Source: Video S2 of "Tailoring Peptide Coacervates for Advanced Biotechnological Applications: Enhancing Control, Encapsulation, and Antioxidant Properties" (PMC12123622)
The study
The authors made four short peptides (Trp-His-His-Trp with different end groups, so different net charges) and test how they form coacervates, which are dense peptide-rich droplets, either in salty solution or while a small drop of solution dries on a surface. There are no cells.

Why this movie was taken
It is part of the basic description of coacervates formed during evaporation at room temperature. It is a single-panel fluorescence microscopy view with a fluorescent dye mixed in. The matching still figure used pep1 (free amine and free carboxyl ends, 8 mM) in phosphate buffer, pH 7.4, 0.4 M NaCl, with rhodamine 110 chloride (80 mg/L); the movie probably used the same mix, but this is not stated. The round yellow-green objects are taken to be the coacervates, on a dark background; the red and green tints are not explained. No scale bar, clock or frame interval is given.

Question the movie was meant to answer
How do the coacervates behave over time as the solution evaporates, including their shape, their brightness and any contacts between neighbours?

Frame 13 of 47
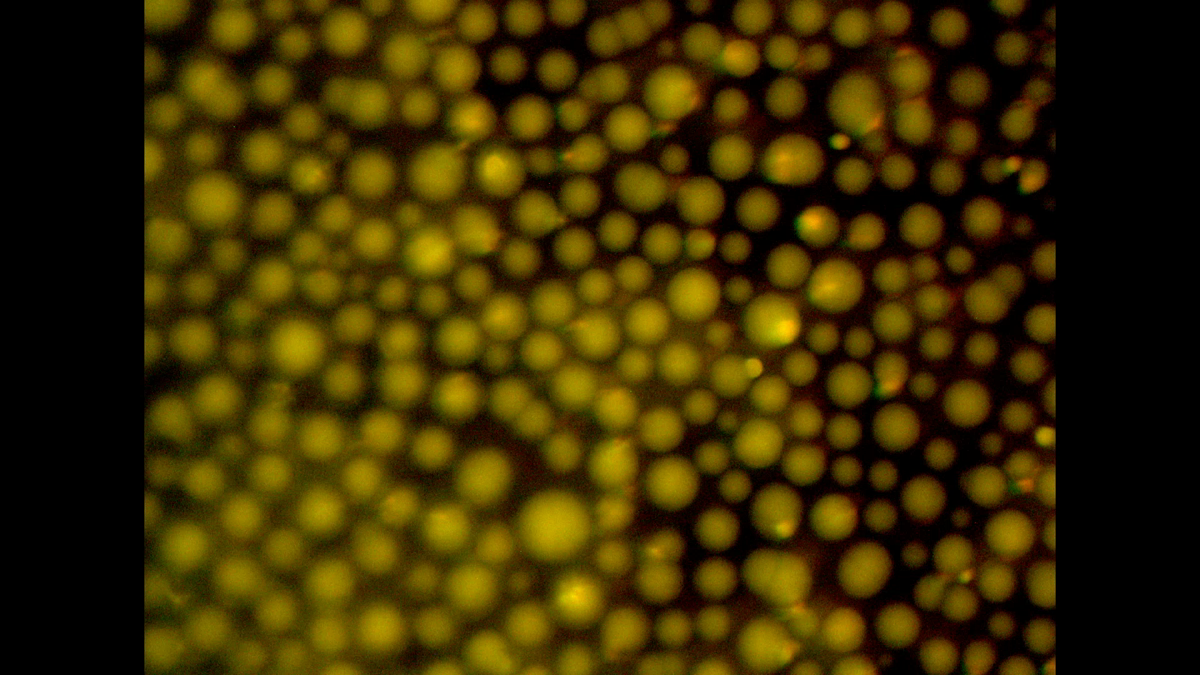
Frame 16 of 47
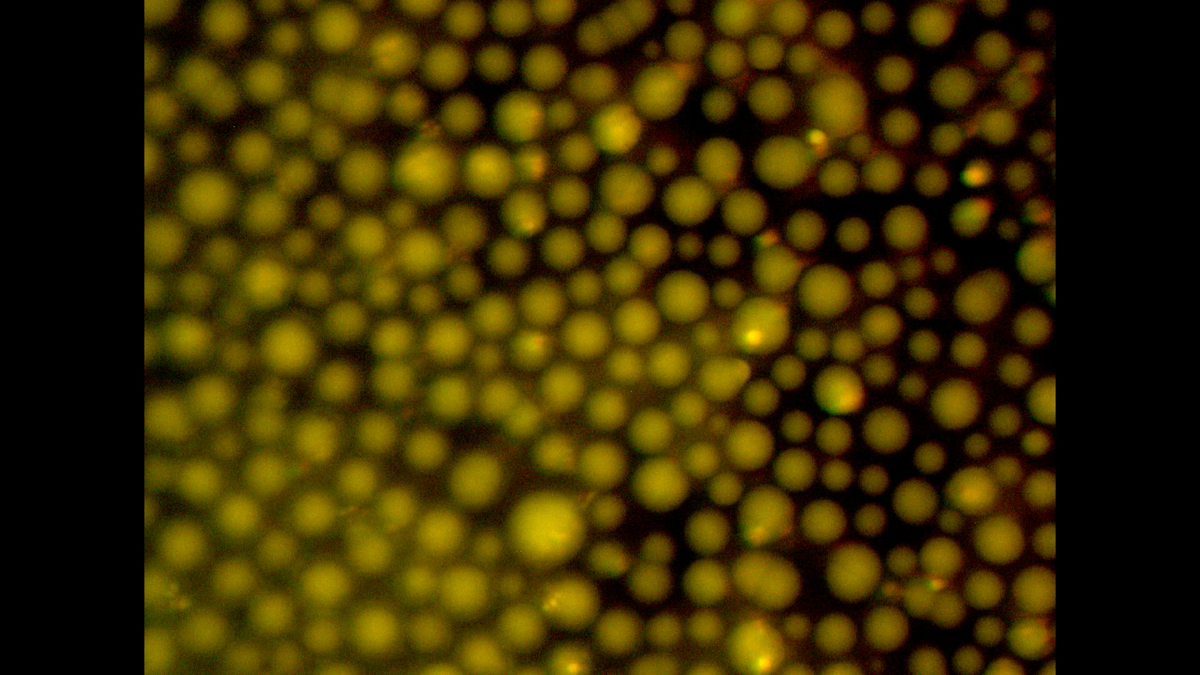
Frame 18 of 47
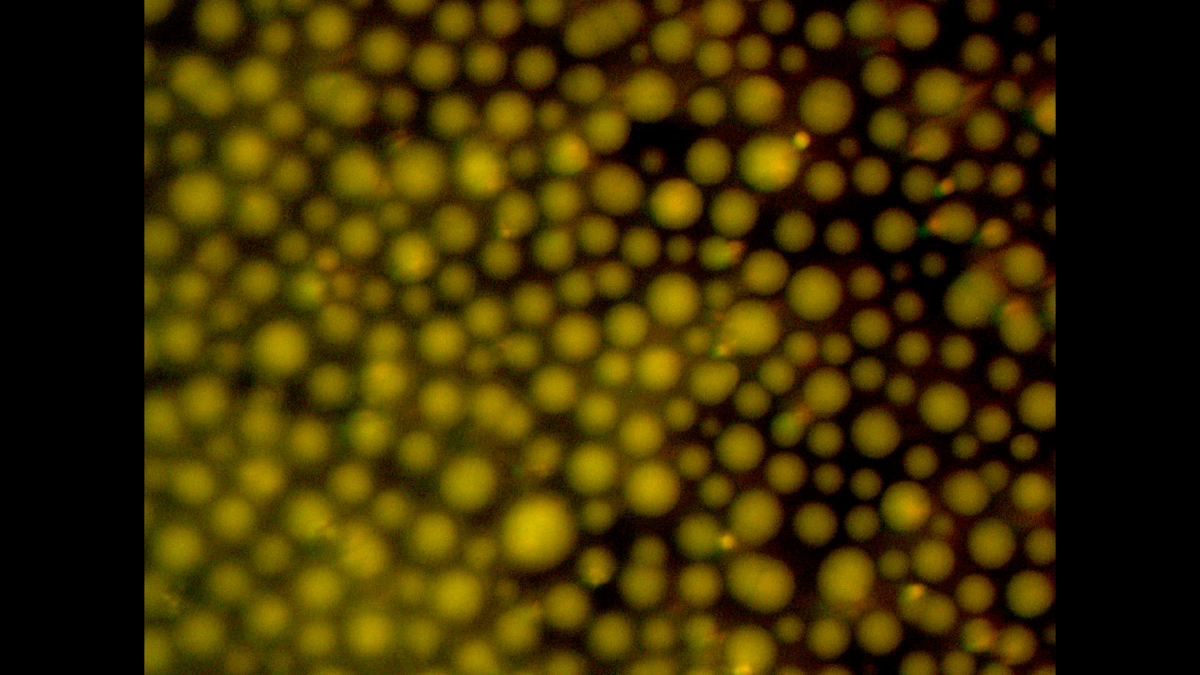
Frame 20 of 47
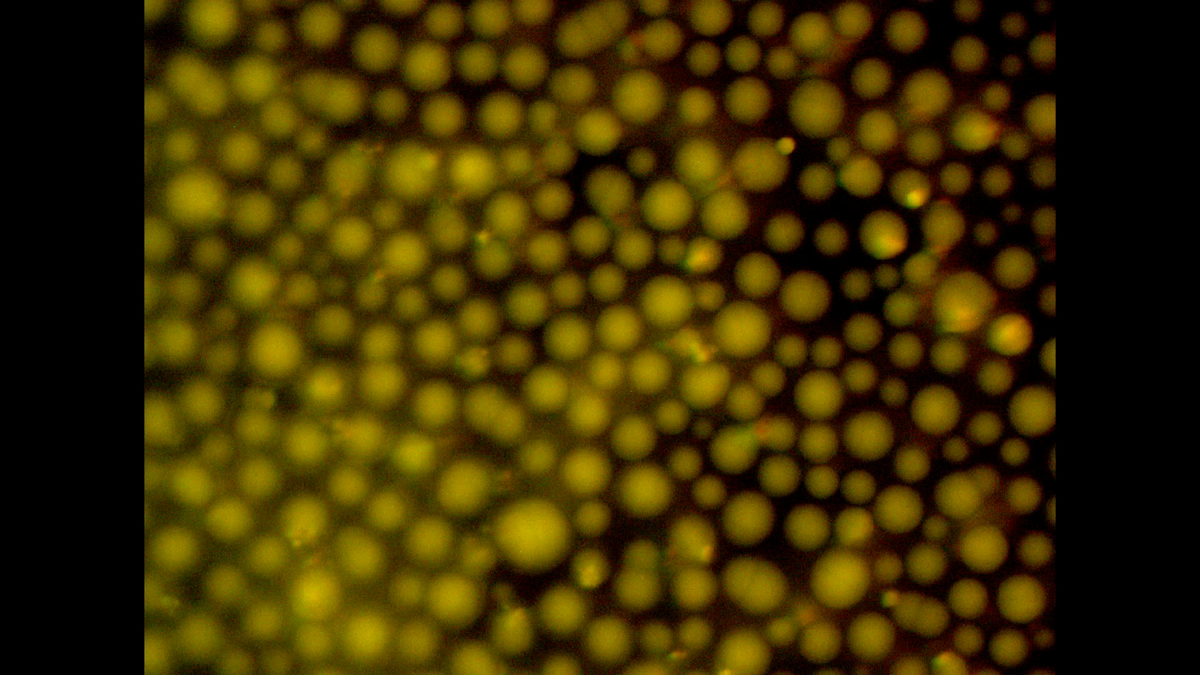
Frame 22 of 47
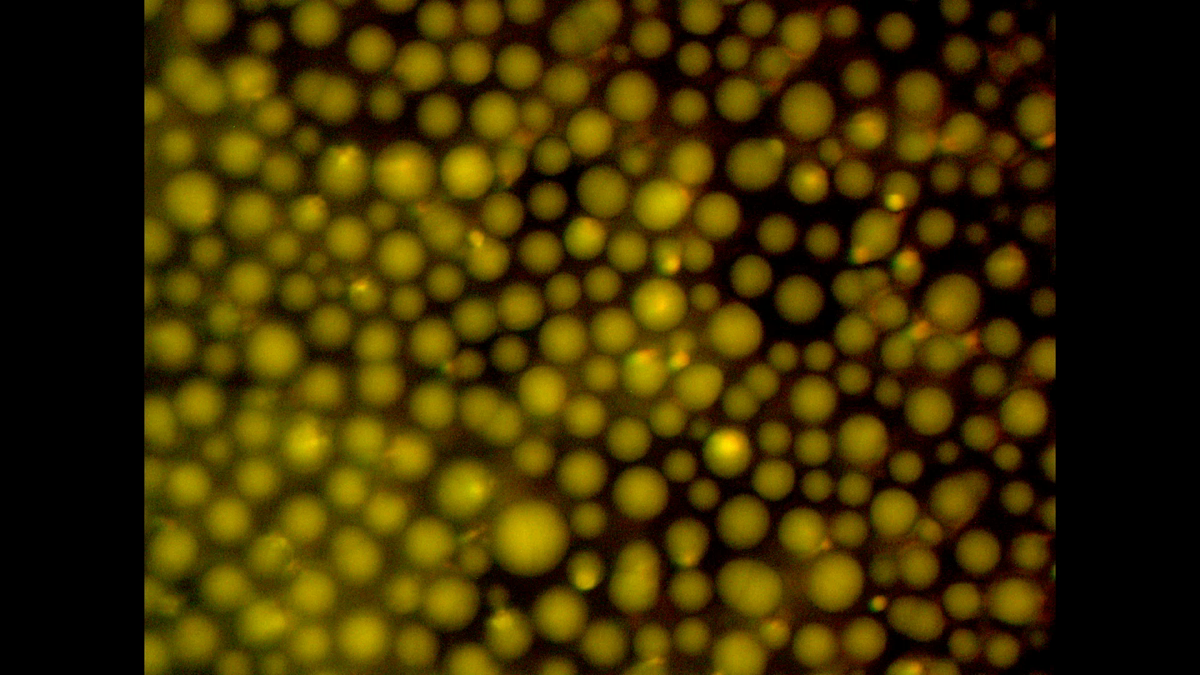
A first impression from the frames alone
Attached beads lose their extra brightness before they lose their shape. The first bead stays compact and bright while it drifts free over frames 6-13. After meeting its host it dims to nearly host level by frame 16, while still projecting as a clear bump. The bump then relaxes through a bean shape. The second bead is bright at frame 20 and much dimmer at frames 22-24, but still forms a distinct corner that softens later. If this is real, bead contents equilibrate with the host faster than interfacial tension rounds the joined body. That would argue for a liquid, dye-rich bead and a viscous dense phase with rapid dye exchange. Dye crossing an unbroken film, or the bead leaving focus, could look the same.

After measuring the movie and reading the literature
Some merging droplets lose glow before shape
In about half of the joins examined (4 of 8), a small, very bright peptide droplet touching a larger one lost its extra glow within a few frames while its bump lasted longer, which may mean that dye spreads faster than the joined body becomes round.

The tests that would settle the cause cannot be run on this movie: it has no clock, no labelled peptide and no optical sections. The one cause test that could be run, whether light is kept in the joined body, was inconclusive. Compared with 25 neighbouring droplets over the same frames, total light rose in three joins, fell in one (E2) and was unremarkable in two, while the neighbours themselves varied by about 30% from drifting haze.

What is seen is narrower. Small, very bright beads arrive among larger, dimmer droplets, first as colour-fringed smears and then as compact dots. I measured eight joins. In four (A, B, E2, E3) the bead's extra brightness halved before its bump, whichever end point was used; E3 is weak because it began only slightly brighter than its host. In E1, which I take to be the second bead named, the bead reaches host brightness while still a notched knob, but on the stricter end point brightness and bump halve together. E4 is a tie. C and D fade slowly, D together with its shape.

The clearest case is the first named bead. Its brightness relative to the host goes from 1.29 to 1.02 between frames 14 and 15, while its bump goes from 13.1 to 11.3 px and is still 5.1 px at frame 24. Even here the evidence is not one-sided: the bump had already shrunk from 18.1 to 13.1 px over frames 11-14 with no dimming, and about half of the sudden change in the ratio comes from the host brightening.

Whole-field artefacts do not explain the dimming. Unfused settled beads stay bright for up to 17 frames, including one lying over a droplet, and the second bead was brightening while the first dimmed. Loss of focus cannot be excluded for E2.

The likeliest reading of the four joins is that dye spreads into the host before the stiff peptide phase becomes round. That the bead is liquid, that the dense phase is viscous, and that dye rather than peptide is moving are all untested. Passage across an unbroken film would look the same.

The source paper reports coalescence, seams, a semisolid shell and weak recovery after bleaching, but I found no account of bright beads or this order. The nearest paper opened, PMC11338219, shows cargo mixing on coalescence and exchange without it. What remains new is a modest example in 4 of 8 hand-picked joins from one movie, which the two other movies could not test.

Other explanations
1. Dye crosses an unbroken film or tiny contact before the dense phases join. For: E1 dims with the gap only just closed; E2 and E3 keep a notch or outline after dimming. Against: A and E1 later become bean-shaped, so they did merge. About 0.3; a variant of the main reading, not separable here.
2. Bead leaves focus or some of it moves away. For: E2's total light falls below controls; many moving beads are blurred, colour-fringed smears and some cross hosts without joining. Against: knob outlines stay visible as they dim; light does not fall in A, B, E1; settled beads stay bright. About 0.2.
3. Measurement: ratio to a thick host centre, host brightening, and a bump read from a blurred outline. It turns E1 into a tie and explains about half of A's one-frame ratio change; it does not remove the order in A or E2. About 0.2 as the main cause.
4. Bleaching, exposure or lamp change: free beads stay bright for up to 17 frames; field brightness rises slowly. About 0.02.
5. Lens effect of the host: may add glow when a bead lies over a host; cannot explain free settled beads. About 0.05.

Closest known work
Nearest opened: PMC11338219 (passages): PDDA/ATP coacervates with different labelled cargo coalesce within minutes and mix cargo; RNA exchanges between separated droplets, and in skin-stabilised droplets small molecules and short RNAs exchange in minutes. Same: cargo equalises with or without merging. Different: no comparison with shape rounding in the passages read; other chemistry; no drying.
PMC8514506 (passages): fusion time set by viscosity, interfacial tension and shear relaxation, with ageing slowing relaxation. Same: slow-rounding framework. Different: no bead-to-host dye equalisation in the passages read.
Seen in search only, not opened: PMC8924231, PMC12636018, PMC11788481 (checks searches).
Left as new: only a bead-by-bead example of glow fading before shape in 4 of 8 joins of a tetrapeptide coacervate in a drying drop. Nine title-and-abstract searches cannot exclude an earlier report.

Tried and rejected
My first light-sum measure by watershed (A and B rise; C and D unusable because the outline jumped) was repeated with fixed circles and 25 control droplets per event; with controls it no longer decides the cause. A first attempt at that test returned no output. Bump values before contact and a few fits are unreliable (E1 f24, E3 f42, E4 f36-37), so pictures were used as a check. A loose tracker caught ordinary droplets and was replaced. Whole-movie fading or bleaching was rejected. The other movies could not test it.

